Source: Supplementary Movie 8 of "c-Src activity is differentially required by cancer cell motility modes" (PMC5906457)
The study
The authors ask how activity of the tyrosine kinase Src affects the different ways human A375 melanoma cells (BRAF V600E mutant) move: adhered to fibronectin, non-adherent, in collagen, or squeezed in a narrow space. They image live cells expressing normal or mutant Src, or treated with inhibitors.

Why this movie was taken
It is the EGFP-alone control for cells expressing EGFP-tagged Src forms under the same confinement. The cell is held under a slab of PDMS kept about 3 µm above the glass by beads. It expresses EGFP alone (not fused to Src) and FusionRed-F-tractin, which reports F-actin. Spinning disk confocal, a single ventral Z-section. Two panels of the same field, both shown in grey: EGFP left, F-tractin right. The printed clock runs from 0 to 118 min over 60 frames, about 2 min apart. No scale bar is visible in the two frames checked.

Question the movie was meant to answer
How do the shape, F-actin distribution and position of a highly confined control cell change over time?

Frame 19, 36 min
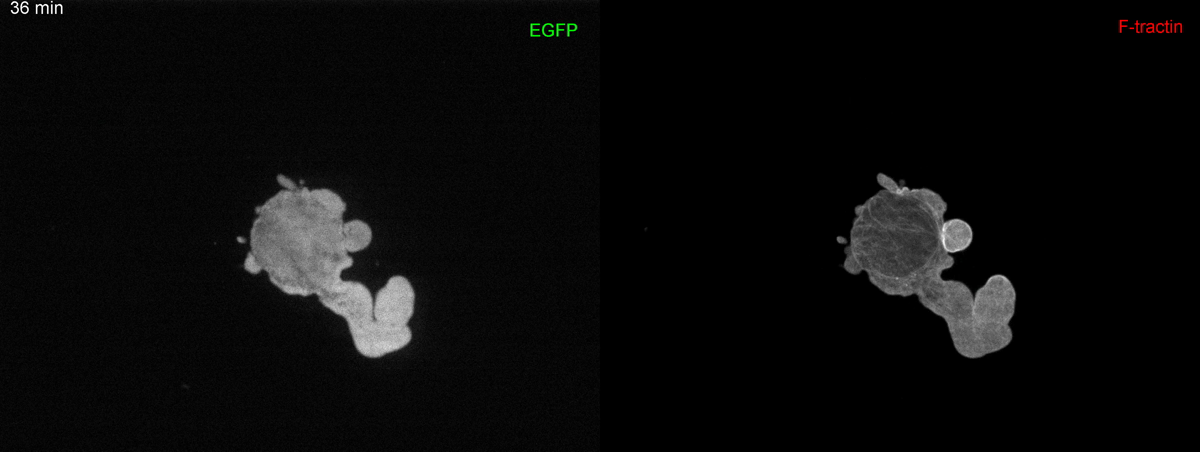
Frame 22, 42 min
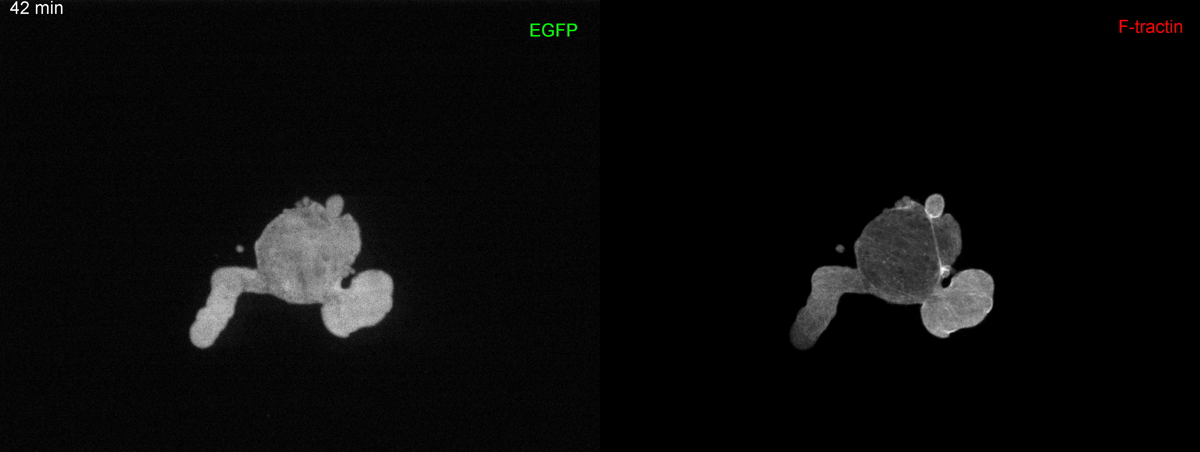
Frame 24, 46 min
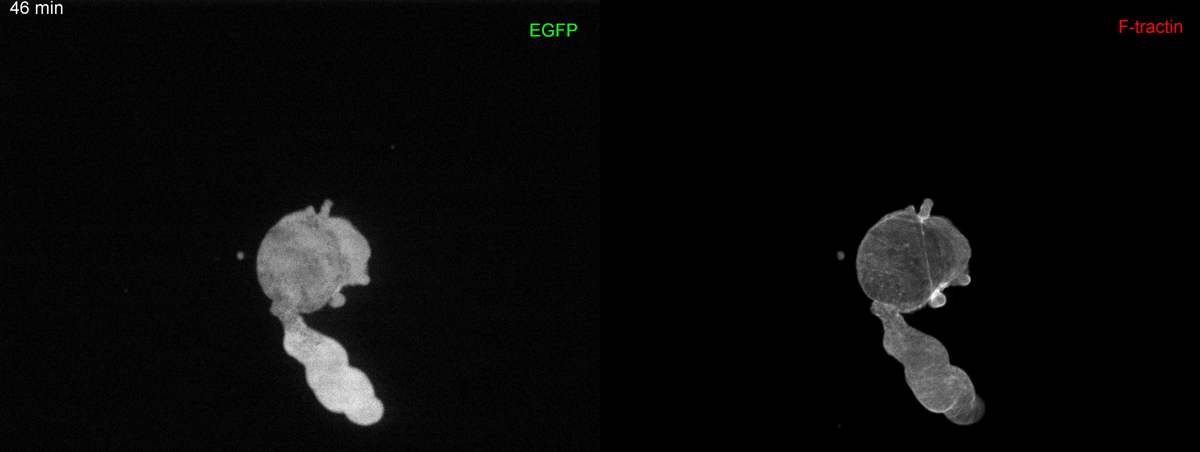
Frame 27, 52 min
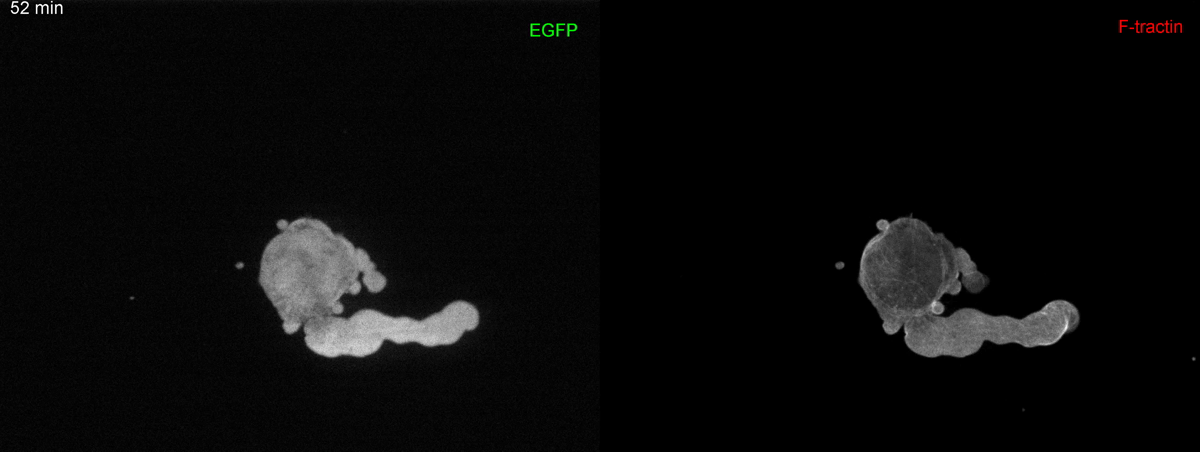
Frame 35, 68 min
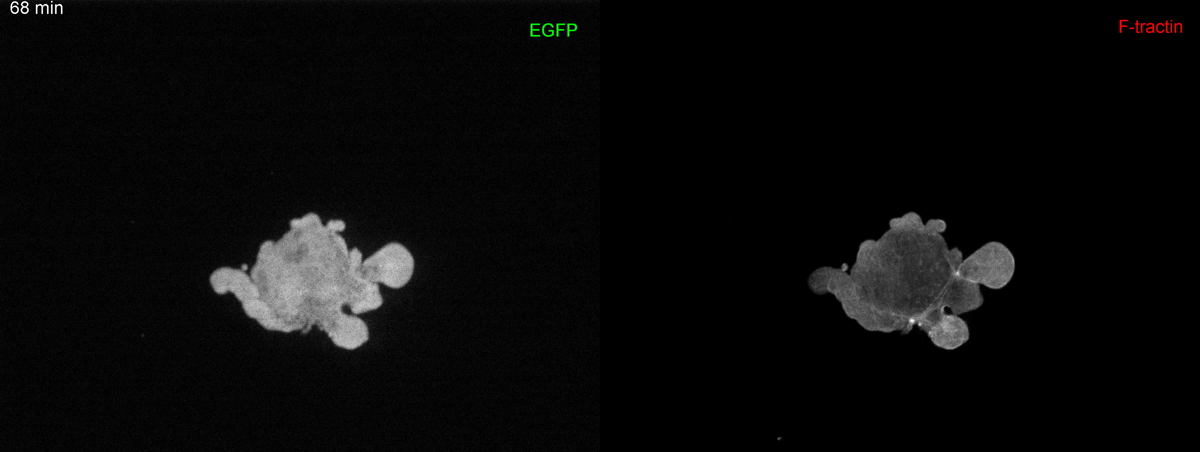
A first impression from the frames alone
The future rear may be marked by a persistent actin-rich flank about 30 min before migration. Seen: from about 36 min the strongest F-tractin spots and retracting bleb necks keep recurring on one side of the body (actin-rimmed sphere at 36 min, bright spots at 40-46 min and 50-52 min, bright necks at 60-70 min, rear cluster at 72-74 min). The arms erupting at 42 and 68 min both start on the opposite flank. The base of the 30 min arm and that of the 42 min arm both slide along the margin toward the actin-rich side before the arms shrink there. Inference: the exchange phase may not be random; slow cortical flow could be converging on one contractile flank, setting a polarity axis well before the cell moves. The notes describe each event but not this common direction.

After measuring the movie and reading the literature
Bright actin side does not predict cell's rear
In one squeezed melanoma cell, actin-bright spots stayed on the lower right for about half an hour before it moved off, but that side ended up beside its path rather than behind it, and the brightness followed blebs as they shrank.

Two tests that the claim needs could not be run: contraction or flow (no myosin channel, frames 2 minutes apart) and repetition in other EGFP-alone cells (this is the only one). The tests that could be run came out mainly against it.

The cell sits for about 70 minutes throwing out and swallowing long blebs, then pours into one large bleb and leaves toward the lower left. The first reader proposed that an actin-rich flank marks the future rear half an hour ahead.

The flank is partly real. From 36 to 70 min the brightest margin clusters on the lower right (resultant 0.73), and a compact spot can be followed there with breaks. Two arms slid toward it, one through 92 degrees in 12 minutes.

It is not the rear. The cell departs at 201 degrees, so its rear is at 21; in 12 of 12 windows the actin vector is 52-85 degrees off. In the last 24 minutes front and rear halves are equally bright. Earlier the maximum sat near the future front, then moved to the bottom and top. A wandering maximum gives equal clustering in 15% of surrogates, 48% if any window counts.

The brightness follows blebs. It correlates with arms present at that moment or 2 minutes before (0.48), less with arms 2 minutes later (0.23). In 5 of 5 shrinking protrusions F-tractin peaks after area does; the leader, which keeps growing, stays dim. This fits published A375 work in which actin and then myosin assemble on blebs that retract. Some results cut the other way: only 1 of 4 collapse sites stays bright, so shrinkage alone does not explain its persistence; later in the movie the rim/EGFP ratio does not follow occupancy; and brightness weakly leads arms by 10-12 minutes (0.25). A local asymmetry of unknown cause remains.

Other movies do not help: across S9, S10, S11 and S12 (myosin), one cell each, the bright margin lay in the rear half in 8 of 23 windows (mean cosine to the next move +0.17, p=0.24). These are coarse and mostly Src-modified cells.

The source paper neither plots nor discusses an axis before departure; Figs 4-7 and Supplementary Figs 4-5 were viewed and Methods read. It states that myosin is uniform before a leader bleb forms. What is left is small: in one cell, 2 of 4 long transient arms ended at one place.

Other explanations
1. Early contractile flank that sets the rear (first reader), 10%. FOR: 83% of peaks in the rear half; arms 3 and 4 end there; the last burst is roughly opposite; weak 10-12 min lead (0.25). AGAINST: 52-85 deg off axis; rear and front halves equal in the last 24 min; early maximum at the future front; 8 of 23 windows elsewhere in the rear half (35%, below the 50% chance rate; mean cosine to next move +0.17, p=0.24). Contractility unmeasured.
2. Chance run of a wandering maximum, 15%. FOR: surrogate 15% (48% for any window); windows with resultant at least 0.73 make up 32% (S9), 16% (S11), 53% (S10) and 24% (S12) elsewhere, though 0% for S11 myosin. AGAINST: a compact spot is trackable.
3. Converging cortical flow as main cause, 7%. FOR: arm 2 and arms 3/4 drift in opposite senses; strand ends move oppositely in f22-25. AGAINST: arm 1 and the leader do not fit; flow not measured; a neck tearing on one edge and healing on the other gives the same drift.
4. Optical artefact (ventral section, thickness), 3%. AGAINST: the local EGFP ratio and compact necks.

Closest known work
Nearest: PMC4522647 (eLife 2015; passages opened). Same A375 cells and F-tractin probe. Actin assembles on a new bleb, then myosin II at about 30 s with retraction; leader blebs flow to a contractile neck. It accounts in outline for bright shrinking blebs. Not in the passages read: a shared collapse site, travelling necks, or a mark of the future rear.
PMC4328143 (Cell 2015; passages opened): fluctuations in contractility are amplified into a polarised cortex with a myosin-rich rear. Same general idea as the first reader's; differs in zebrafish progenitors and no rear mark tens of minutes ahead in the passages read.
PMC8253594 (eLife 2021; passages opened): A375 leader blebs, flow to the neck, cofilin/ADF for retraction; no pre-migration axis in passages read.
PMC9337749 (review 2022; passages opened): in zebrafish germ cells the first sign of polarity is F-actin at the future FRONT.
PMC13364714 (Nat Cell Biol 2026; passages opened): polarity inside A375M2 leader blebs, not along the body margin beforehand.
One search for blebs travelling round the cell gave no direct match in titles or abstracts, which is weak evidence of absence.
Left as new: at most that two successive long blebs in one cell ended at one site.

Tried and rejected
Frame-independent shuffling gave p<0.0005 for the peak but ignores autocorrelation; replaced by the random-walk surrogate. The last summary line of a check used distance instead of angle and is wrong; recomputed in a check. In a check windows with larger moves also gave no prediction: 16 windows, mean cosine 0.18, p=0.31; 9 windows, 0.00, p=1.0. Polar cross-correlation for rotation was too weak in many frames. Automatic body tracking in S9-S12 is coarse, especially S10, and S9 bleaches heavily; these are screens. My first draft implied lasting brightness wherever blebs shrink; a check showed this at only 1 of 4 sites, so it was narrowed.

